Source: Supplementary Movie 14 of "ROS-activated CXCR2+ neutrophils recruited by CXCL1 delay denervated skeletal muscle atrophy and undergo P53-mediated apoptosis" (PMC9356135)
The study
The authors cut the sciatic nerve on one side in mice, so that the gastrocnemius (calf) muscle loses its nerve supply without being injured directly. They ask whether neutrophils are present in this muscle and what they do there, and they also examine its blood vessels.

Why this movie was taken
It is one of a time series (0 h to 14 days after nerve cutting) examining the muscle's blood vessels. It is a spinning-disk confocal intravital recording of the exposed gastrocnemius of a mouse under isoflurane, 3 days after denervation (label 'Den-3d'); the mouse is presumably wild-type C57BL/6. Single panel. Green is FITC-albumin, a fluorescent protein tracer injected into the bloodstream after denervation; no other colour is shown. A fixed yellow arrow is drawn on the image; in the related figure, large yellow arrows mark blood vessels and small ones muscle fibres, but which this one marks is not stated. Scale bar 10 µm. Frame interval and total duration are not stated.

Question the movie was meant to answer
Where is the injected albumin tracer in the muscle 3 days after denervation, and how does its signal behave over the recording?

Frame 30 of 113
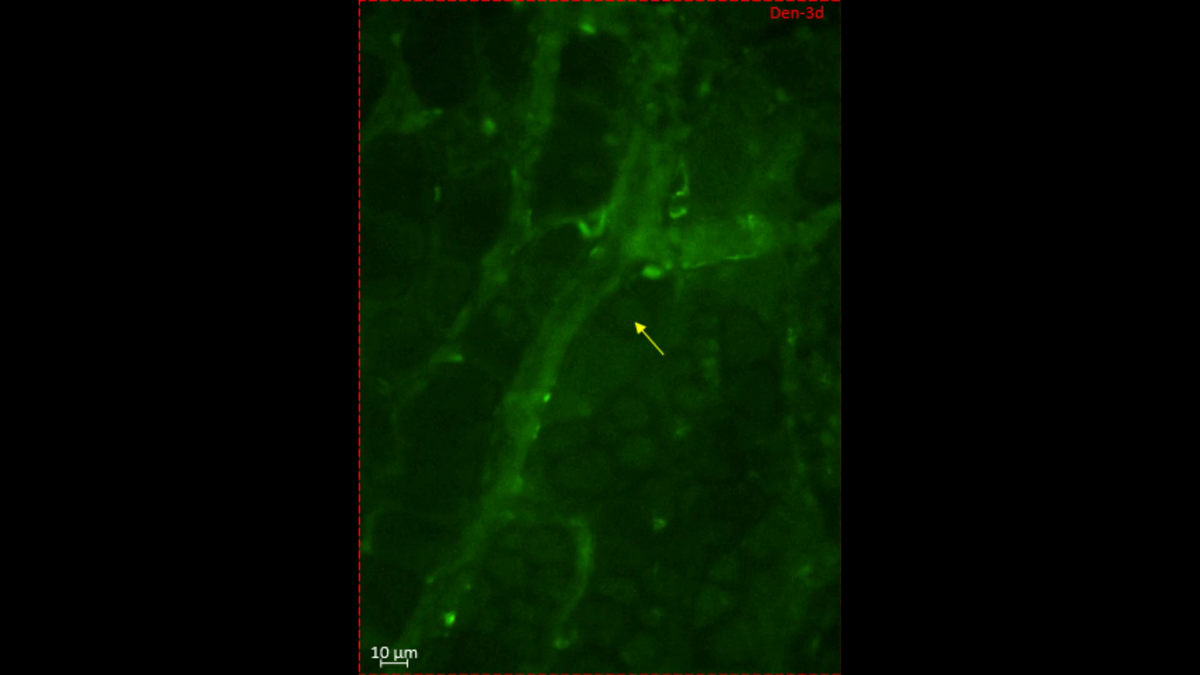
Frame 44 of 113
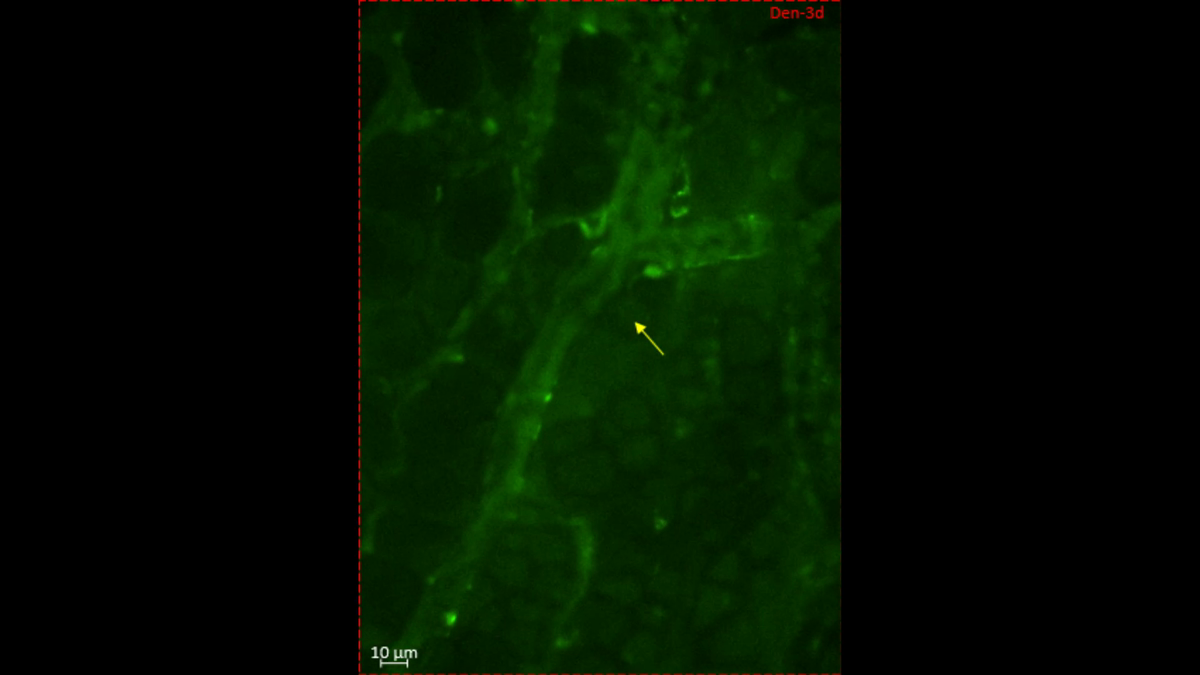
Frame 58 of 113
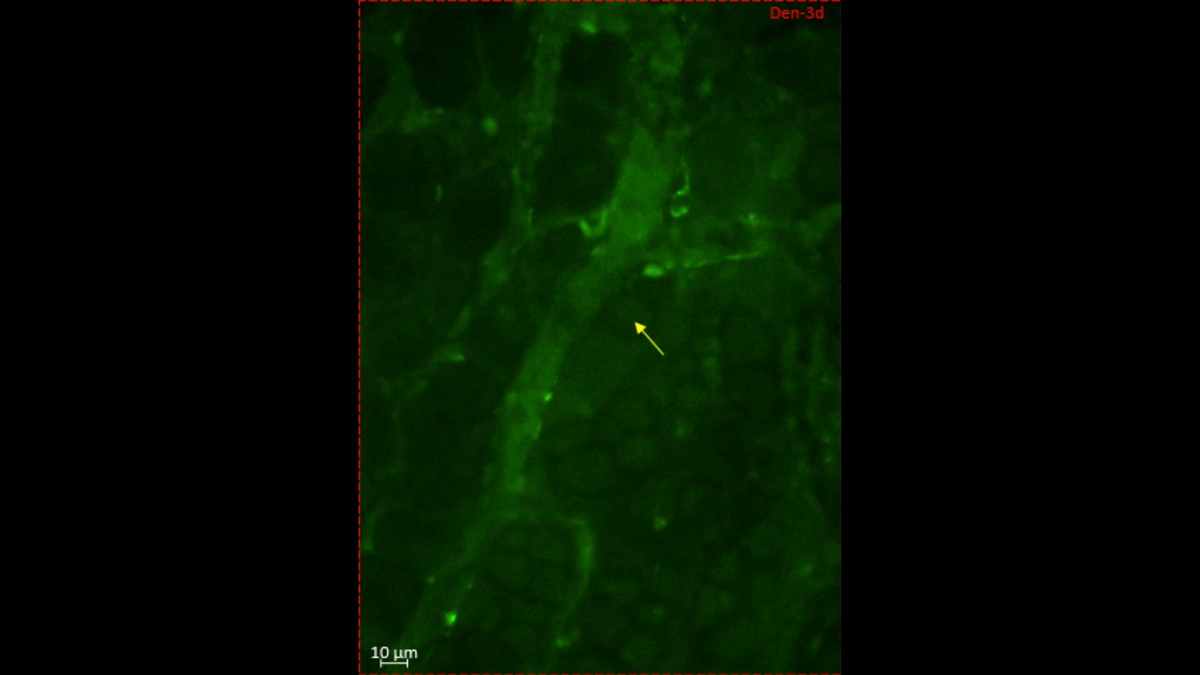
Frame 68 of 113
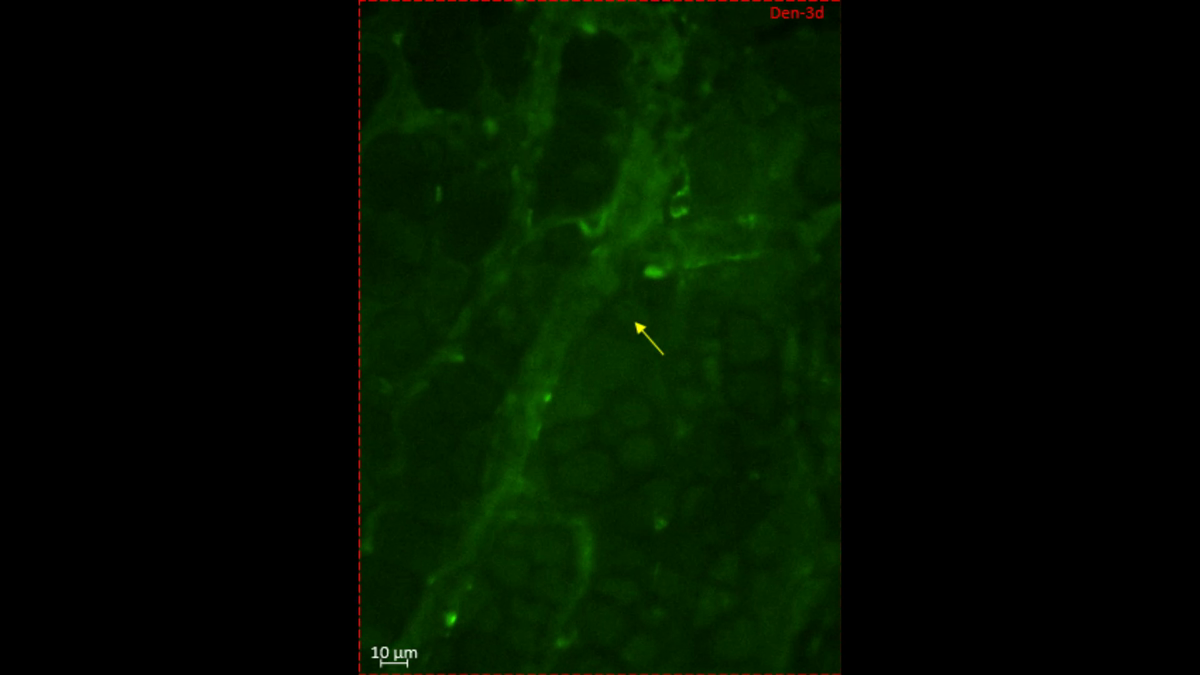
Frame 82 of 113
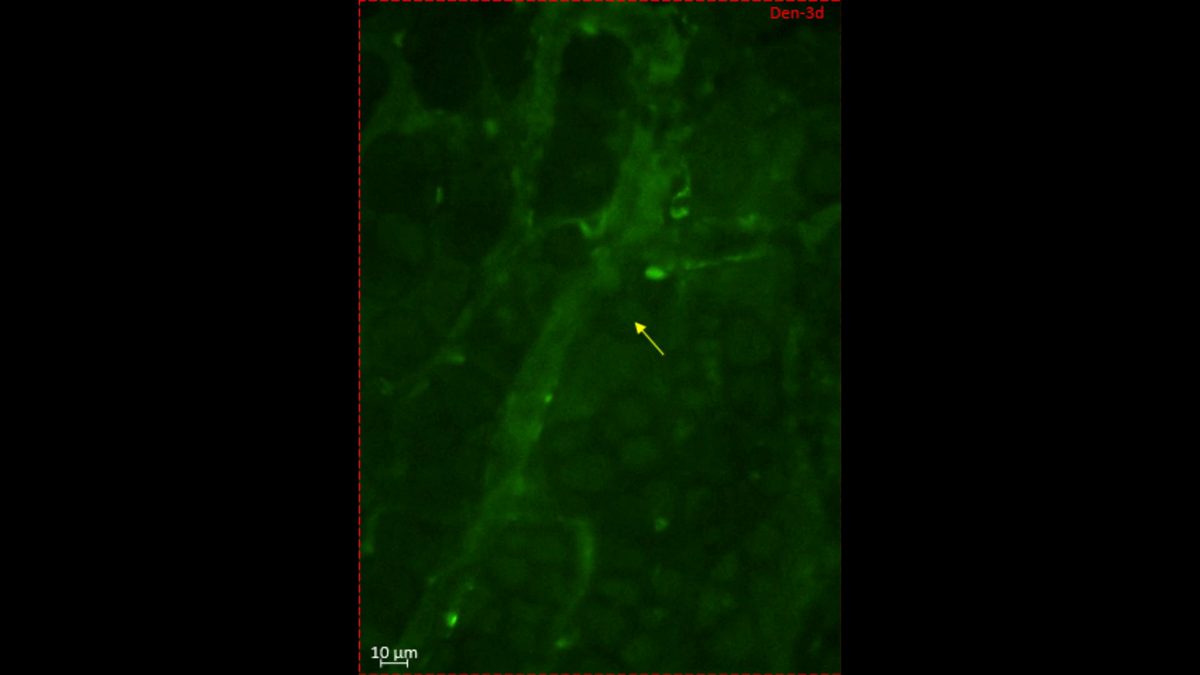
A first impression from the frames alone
A wall-associated body rounds up, loses a thin process, gains signal and shifts away from the limb. Frames: early on (about 12-45) this body carries a thin curved tail toward the limb. Later (from about 74) the tail is not visible, the body is compact, about 7 µm long, and it becomes the brightest object near the junction. My measurements in the notes give a gain of about half between frames 30 and 113 and 2.5-3 µm more movement than most neighbours, while most other deposits hold or dim. Established: perivascular macrophages and other leukocytes can take up plasma protein and change shape. Inference: a tracer-loaded cell may be retracting a process and moving. The slow focal drift could bring a compact body into focus and take its tail out, so cell identity and active movement are unproven.

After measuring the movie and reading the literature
One bright vessel-side body shifts and brightens
In one recording of a calf muscle three days after nerve cutting, one of 20 tracked tracer-bright spots shifted about 3 micrometres away from a vessel and nearly doubled in brightness while the other 19 stayed in place; what it is, and whether it moved by itself, is untested.

One optical plane, one colour and no frame interval limit this finding: a depth test and a cell marker cannot be run, so identity and active movement stay open.

Three days after sciatic nerve cutting, the albumin tracer fills the vessels of this calf muscle and marks small bright bodies along them. One, about 6 by 4 µm, sits in the dark angle between a vessel limb and a side branch. The first reader said it rounds up, loses a thin process, gains signal and moves away from the limb.

Two of the four claims hold, in 1 of 20 tracked deposits. Corrected for the motion of the other 19, the body shifts 3.1-3.3 µm; none of the 19 shifts more than 1 µm in the three frame pairs counted. The six deposits nearest the junction give the same answer. It is still until about frame 67, moves until about 103, and stops. Its local contrast rises 1.7-1.9 fold; none of the 19 gains more than 1.2 fold and 13-16 dim. The last frames are clipped at 255.

Two claims do not hold. The aspect ratio stays mostly at 1.7-1.8, so rounding is not shown. The strand fades to about 0.3 of its contrast, but recovers to about 0.7, and five of six nearby fixed structures also fade and partly recover. Its loss is earlier and deeper than theirs, yet focus is a sufficient kind of explanation. Retraction is unproven.

Focus is the main threat to the movement too: it explains the early brightening, and the steepest gain overlaps a focal excursion. I matched late to early frames by surrounding tissue with the body masked. Frame 109 matches 41, 65 and 73 at r about 0.95, yet the body is displaced by about 6 pixels and far brighter. Other deposits partly recover after frame 96; the body does not reverse. Focus shared by the field is therefore not the whole cause, though a local tilt or a passive push remains possible.

The best reading, about 60%, is a real local shift of a tracer-bright body, perhaps a perivascular macrophage. Brightening does not show uptake.

No clear repeat appeared at 0 h, 1 d or 12 h. Two spots at 12 h brighten along vessel-like lines, which looks like filling. One event cannot be tied to denervation.

In the passages read, the source paper uses these movies only to argue that vessels are open and tight; Fig. 3 leaves this body unmarked. Skin perivascular macrophages that capture intravenous dextran are known and mostly sessile. What is left as new is one small unlabelled relocation.

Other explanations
1. An oblique object sectioned at changing depth, including a local tilt (about 30%). For: focal drift is real, 92% of the variance of the other deposits is one shared component, and the strand follows a focus-like course. Against: matched-plane pairs and no reversal with focus; 0 of 19 others show an apparent shift over 1 µm under the same drift.
2. Passive push by the vessel wall or lumen (included in the 60% for true movement; about 10%). For: the lumens brighten between frames 78 and 107. Against: the 6 nearest deposits do not move with it. Active motility is therefore not shown.
3. Intravascular leukocyte or plasma pocket (under 5%). It lies in the dark angle outside the visible lumen in every frame viewed.
4. Tracer uptake as the reason for brightening: untested. A body moving into the optical section would give the same gain.
5. Bleaching, rescaling, splice: most neighbours dim while the body gains, and there is no jump in frame differences. Saturation only clips the end.

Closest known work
Nearest opened: PMC4961461. Mouse ear dermis: perivascular macrophages take up intravenous 2 MDa dextran, send protrusions between endothelial cells, and are mostly sessile with scarce motility. Same: bright bodies beside vessels after an intravenous macromolecule. Differs: skin, dextran, steady state, identity proven by markers and z-stacks. Left as new: a single 3 µm relocation of an unlabelled tracer-bright body in denervated muscle.
Not opened, openings seen only: PMC9629833, LYVE1/MHCII macrophage subgroups in mouse skeletal muscle, so the cell type exists there; PMC9672103, neutrophils moving along pericyte processes toward perivascular mast cells in inflamed venules.
Source: PMC9356135.

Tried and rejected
Whole-field drift: only a few pixels, and subtracted. Focus common to the field as the sole cause: matched frames still differ. Rounding: rejected. Strand withdrawal before movement: first kept, now dropped, because nearby fixed structures fade and recover too. Brightest-pixel position at frames 1-9 picked a neighbouring wall spot, so local tracking was used. First tracker let weak peaks jump to other objects, for example the 668,266 spot onto the body; not used. Repeat search: automatic tracking of 44 (0 h), 36 (1 d) and 111 (12 h) spots gave some deviations. I inspected 8 deviating spots: 0 h and 1 d ones are patches in vessels; in the 12 h movie 678,245 brightens, lengthens and gains a bead and 535,383 brightens, both along vessel-like lines, and two others show no body moving. The three largest 1 d deviations (17-19 px, weak peaks) were not inspected.

